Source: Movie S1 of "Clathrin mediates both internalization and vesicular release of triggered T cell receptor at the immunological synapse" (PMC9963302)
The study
The authors place T cells on glass-supported lipid bilayers carrying the adhesion protein ICAM-1 and a T cell receptor (TCR) ligand, a stand-in for an antigen-presenting cell. They image the contact face and test what clathrin and its adaptor proteins do with the TCR there.

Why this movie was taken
It is the live-cell companion to images of cells fixed at set times. A CD4 T cell from an AND TCR transgenic mouse, expressing clathrin light chain a tagged with mCherry (CLCa, magenta), contacts a bilayer with ICAM-1 (200 per µm²) and its specific peptide-MHC, I-Ek-MCC (50 per µm²). TCR is labelled with anti-TCRβ (cyan); ICAM-1 is not among the channels labelled. Imaging is apparently TIRF, which shows only the layer next to the bilayer. Single panel, two colours merged. The caption gives 5 min on the bilayer and 0.3 frames per second (about 3.3 s per frame if this is the recording rate); 112 frames. No clock or scale bar is visible.

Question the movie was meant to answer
Where are clathrin and TCR at the contact face, and how do their positions and brightness change over time, relative to each other?

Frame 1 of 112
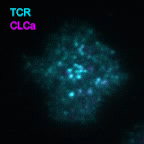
A CD4 T cell is reading a bilayer that stands in for an antigen-presenting cell: its TCRs bind I-Ek-MCC while its integrin LFA-1 grips ICAM-1. In other work on such bilayers, engaged TCRs gather into signalling microclusters that actin flow, and later dynein, carry inward to a central cluster (cSMAC), where receptors are internalised or shed outward in vesicles budding from the plasma membrane. Clathrin triskelia, recruited by adaptors, coat membrane and could serve either route; the movie asks when and where clathrin light chain meets TCR along this path.

This cell has already spread, with broad, uneven lobes, and has begun sorting its receptors. The brightest TCR clusters form a loose, still separable group near the middle of the contact, while fainter puncta and diffuse receptor extend to the edge, so the synapse looks immature, without a compact cSMAC. Clathrin is sparse and dim at the membrane: a few puncta between centre and periphery carry both signals, whereas the brightest central clusters and one bright outlying cluster are nearly pure TCR. Clathrin therefore appears to be associated with only some clusters; one frame cannot tell whether it has yet to arrive at the others or has already left.

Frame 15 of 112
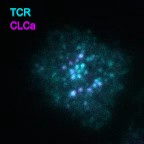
Clathrin is being added to TCR clusters that already exist, which answers the earlier question for one of them: the bright outlying cluster, nearly pure TCR at the start, gains clathrin light chain within a few frames and keeps it, with its TCR still bright. Clathrin also builds up on the neighbouring mixed clusters and on the near side of the central group, while other central clusters remain almost clathrin-free. Recruitment is therefore local, probably adaptor-driven, and takes tens of seconds if frames are 3.3 s apart.

Clathrin-bearing clusters above and beside the centre also creep inward, consistent with actin-driven transport, whereas the outlying row moves little. The persistence of both signals shows coat association, not completed uptake; budding in either direction remains possible.

A few clathrin patches with little TCR brighten and then fade near the centre, perhaps coated endosomes or short-lived coats. The cell edge meanwhile remodels, withdrawing some lobes and extending another, so the contact is still dynamic.

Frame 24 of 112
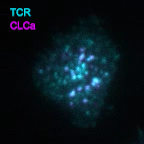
Clathrin recruitment is spreading to more pre-existing TCR clusters outside the centre. An elongated cluster just above and beside the central group, almost pure TCR at frame 15, gains clathrin light chain first at its outer end and carries both signals by frame 24, about 30 s later at 3.3 s per frame. Two small clusters farther out also gain clathrin, one only weakly. The central clusters, though rich in TCR, remain largely clathrin-poor except on one flank. Receptor density alone therefore does not seem to set recruitment; adaptor availability or local signalling state may matter, or the central receptors may already have passed that stage.

Clusters are also merging: in the outlying row, the three-part group compacts into one patch, now the most TCR-bright of the row, and with its nearest neighbour shifts slightly inward, probably by actin flow. The row is thus not wholly static, although the cluster at the opposite end, the one that gained clathrin first, stays put. Its clathrin remains without TCR loss, so uptake is still unshown. The cell margin withdraws on one side as a thin lobe extends elsewhere.

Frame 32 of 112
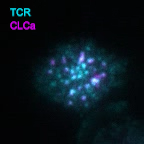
Clathrin is now reaching TCR clusters near the periphery as they travel inward. Two small clusters on the side beyond the compacted outlying patch, almost pure TCR at frame 24, gain clathrin light chain, one within about four frames and the other later. The compacted patch itself gains clathrin, by roughly half, without gaining TCR. On the opposite flank, a cluster moves steadily toward the centre as its clathrin share rises. Near-pure TCR puncta at the retracting margins also move inward, so transport apparently does not require visible clathrin, consistent with actin flow.

Above the centre, two mixed clusters fuse into a clathrin-rich streak. The central receptors stay clathrin-poor, and the one flank that carries some clathrin keeps about the same clathrin share, so the frames do not tell whether central receptors have lost a coat or never had one.

A TCR-poor clathrin patch seems to slide from beside the centre to the edge of the compacted patch within about 15 s, possibly a mobile endosome. Opposite lobes withdraw while a side lobe extends, and a second, dimmer cell spreads nearby.

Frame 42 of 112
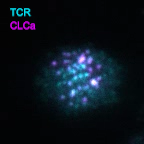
Clathrin is building up on TCR clusters around the centre faster than it leaves them. Over about 33 s, the fused streak above the centre compacts into a rounder patch and gains clathrin light chain strongly, and the compacted outlying patch brightens in both signals. Its TCR is not lost as clathrin rises, so clathrin is still accumulating with receptor rather than visibly removing it.

Small clusters on both flanks move inward, one growing richer in clathrin on the way. New clathrin-bearing puncta appear near the upper margin, so some clusters probably recruit it soon after forming. One mixed cluster reaches the edge of the central group with clathrin still attached, while the group's interior stays clathrin-poor and loosely packed. Arrival at the centre therefore does not strip clathrin at once.

The TCR-poor patch beside the outlying patch vanishes within three frames, fitting a mobile endosome, while another clathrin-rich spot appears beside the centre and persists. Side lobes first stretch the contact sideways and then retract, leaving it smaller, and the neighbouring cell also withdraws.

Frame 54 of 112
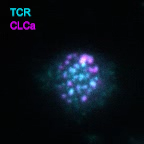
Clathrin now leaves a cluster while its receptors stay behind. The compacted outlying patch, whose clathrin light chain peaks at frame 42, loses about half of it over about 40 s, roughly a third of it in the first 13 s, yet keeps almost all its TCR. The elongated cluster at the far end of the same row shifts the same way more weakly. Uptake of the whole cluster would have removed both signals, so partial coat disassembly is likelier, perhaps with a handover to other membrane-shaping proteins, although internalisation of some receptor cannot be excluded. Because the patch barely moves, reaching the central group is not required for clathrin loss.

Elsewhere clathrin is still accumulating: the patch above the centre joins its neighbour, and two clathrin-rich spots beside the centre converge and brighten. Flank clusters also draw inward, leaving an incomplete ring of clathrin-bearing clusters around a TCR-rich, clathrin-poor interior, while the contact contracts, probably with actin flow.

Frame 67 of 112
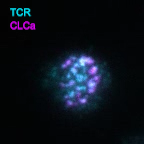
Clathrin is turning over around the ring: the largest patch loses some while the outlying patch, which had just lost half of its own, regains it. The patch above the centre, very rich in both markers at frame 54, sheds about a quarter of the clathrin light chain from its inner part, mostly over the last 15 to 20 s, while its TCR stays bright; its outer part loses less. This second case of clathrin leaving before receptor supports coat disassembly or handover, with the loss greatest on the side facing the centre, though budding of some receptor would look similar.

On the flank, the outlying patch gains clathrin along its outer and lower sides as a clathrin-rich, TCR-poor patch appears next to it and draws close. Its TCR spreads over a longer area without falling in total. A coat can thus return to receptors that had lost one, by new assembly or by fusion with the arriving structure. The two clathrin-rich spots beside the centre fuse into one bright patch that stays clathrin-rich as its TCR rises slightly. On the opposite side, small puncta coalesce into a streak. The ring is therefore filling in around an interior that remains clathrin-poor, probably by continued actin-driven transport.

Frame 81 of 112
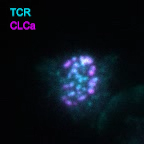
The synapse now holds a nearly steady arrangement, a ring of clathrin-bearing TCR clusters around a clathrin-poor interior, while coats turn over within the ring. Over about 46 s, the outlying patch, now part of the ring on the flank, loses the clathrin light chain it had regained, from its outer, upper side and mainly between frames 72 and 78, while TCR remains there. Clathrin is left concentrated in one compact spot at its lower end. This second loss from the same receptors again favours rounds of coat assembly and disassembly, or handover. Here it is the outer, upper side that loses most, so no fixed direction applies.

The fused spot above it stays clathrin-rich, then dims a little and stretches into two parts. The patch above the centre compacts, and its clathrin becomes locally more concentrated without a clear rise in total, which fits redistribution within the patch at least as well as new assembly.

The cluster below the centre creeps inward as its clathrin fades. Central receptors form linked clumps, not yet a compact cSMAC. Thin, TCR-dim lobes probe outward, and a neighbouring cell spreads closer.

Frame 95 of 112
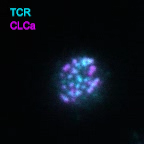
Clathrin again comes off the largest cluster while its receptors stay. The patch above the centre shows a local peak of clathrin light chain near frame 83 and loses about a third of it over TCR-rich membrane by frame 93, about 33 s later, while its TCR stays bright and neighbouring ring clusters keep their clathrin. The compact clathrin-rich spot on the flank becomes mixed within about 15 s, through a TCR rise as much as a clathrin fall, and joins the cluster above it into one streak. That cluster, the former outlying patch, gains clathrin once more, with a sharp local burst near frames 87 to 89, and then loses it. Repeated gain and loss on the same receptors suggests rounds of coat assembly and disassembly, though uptake or shedding of a small TCR fraction would be hard to see.

Two TCR-poor, clathrin-rich patches on opposite flanks persist, so shedding is not synchronised. A clathrin-rich patch also appears within the lower interior near frame 93, possibly an endosome.

The cluster below the centre joins the inner clumps and the thin lobes withdraw, leaving a compact, rounder contact, probably through actin-driven contraction. The neighbouring cell retracts, and no single compact cSMAC has formed.

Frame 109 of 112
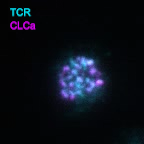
Clathrin keeps turning over around the ring, and the contrast between ring and interior begins to soften. The central receptors, the most clathrin-poor until now, gain some clathrin light chain over the last 45 s, while their TCR dims slightly. Local assembly there, mixing of ring clusters inward or clathrin-coated endosomes beneath could each explain this; the ring still carries more clathrin per receptor.

At the outer end of the flank streak, clathrin builds up from about frame 98, and by frame 109 it forms a bright, compact spot partly separated from the TCR-richer inner part. The regained coat therefore lies on the side away from the centre, probably through new assembly there, although coated membrane sliding outward or an arriving endosome could look similar.

Just above it, the TCR-poor, clathrin-rich patch brightens until about frame 104, then dims and shrinks over the next 15 s or so as faint clathrin appears outside it. Coat disassembly or movement away from the bilayer could explain the loss.

Clathrin also becomes more evident on clusters along the opposite and lower margins. The TCR-bright patch above the centre loosens into smaller clusters, with TCR falling only by about a tenth and its clathrin edging up again. Central receptors remain separate clumps, still without a compact cSMAC.

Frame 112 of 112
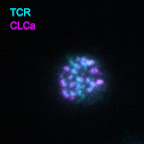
Over these last 10 s or so the synapse holds its pattern, with only small adjustments. The clathrin-rich spot at the outer end of the flank streak stays bright and in place, and the TCR-richer inner part remains joined to it, which fits a coat on the same membrane domain slightly better than a passing endosome. Just above, the TCR-poor clathrin patch broadens outward: its peak dims further while its total clathrin levels off, so clathrin is spreading there rather than simply leaving. A cluster on the opposite margin becomes slightly richer in clathrin, while the thin, TCR-dim lobe below the contact withdraws further, probably as local actin protrusion gives way.

The movie therefore ends with clathrin light chain still richest on peripheral TCR clusters, though central receptors carry more than they did earlier and the difference is smaller. Clathrin often joined existing clusters, then partly left while TCR stayed. That favours transient coat work or handover over wholesale uptake, but does not show where any budding membrane goes.

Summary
The T cell gathers ligand-engaged TCRs into clusters and moves many inward, probably by actin flow, while clathrin assembles on and partly leaves individual clusters. Times assume 3.3 s per frame, counted from frame 1. At the start the contact is broad and lobed, with TCR-bright clusters loosely grouped at the centre and little clathrin. By about 100 s (frame 32), many pre-existing clusters outside the centre have gained clathrin light chain, some while travelling inward. By about 175 s (frame 54), the contact has shrunk by about 40%, total clathrin signal has roughly doubled, and an incomplete ring of clathrin-bearing clusters surrounds a clathrin-poor interior. From about 140 s, some clusters lose part of their clathrin over tens of seconds while TCR stays bright. The compacted outlying patch loses about half by frame 54, regains it by about frame 68 and loses it again by frame 78; the patch above the centre loses some near frame 65 and about a third near frames 83 to 93. The ring persists while its coats change, but central receptors gain some clathrin after about 310 s (frame 95). No compact cSMAC forms; on bilayers this can take about 10 min (PMC4923147), longer than the movie. No uptake or budding is resolved.

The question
Partly answered. Clathrin joins TCR clusters that already exist, mostly between centre and periphery, while central clusters stay TCR-rich and relatively clathrin-poor (frames 32, 54, 95), less so at the end (frame 112). Clathrin rises from sparse to conspicuous between frames 1 and 54, then turns over locally. On several clusters it arrives after TCR: the first outlying cluster in frames 1 to 15. On others it leaves first: the compacted outlying patch in frames 42 to 54, and the patch above the centre in frames 83 to 93. These losses are partial. The two display channels can be separated, but their values are uncalibrated, faint clathrin over bright TCR may be under-shown, bleaching could alter the ratio, and one cell cannot establish how general the order is. Where receptor goes is not shown: other work finds rapid TCR uptake without clathrin pits in activated T cells (PMC5913236) and, in killer T cells, TCR mostly in outward-budding vesicles (PMC7614748).

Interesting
1. The compacted outlying patch lost, regained and again lost clathrin while its total TCR held steady as it spread (frames 42 to 78). Successive coats may form on one receptor domain, perhaps each removing a little membrane. Confidence is moderate, since a TCR-poor clathrin patch arrived beside it during the gain. Faster two-channel TIRF with a dynamin or auxilin marker, and a pH-sensitive TCR tag, would separate uptake from disassembly.

2. Some clathrin-rich patches carried little TCR, either briefly (frame 32) or for longer on opposite flanks (frame 95). They could be endosomes near the membrane or coats on other cargo, such as LFA-1. That they exist is fairly certain; their identity is a guess. Labelling AP-2, EEA1 and LFA-1 would test it.

3. Clathrin accumulated as the lobed contact contracted (frames 1 to 54). Retraction might concentrate receptors or lower membrane tension, easing coat assembly, but the two may merely coincide. Confidence in a causal link is low. Inhibiting myosin II or Arp2/3 acutely, with a membrane-tension probe, would test it.

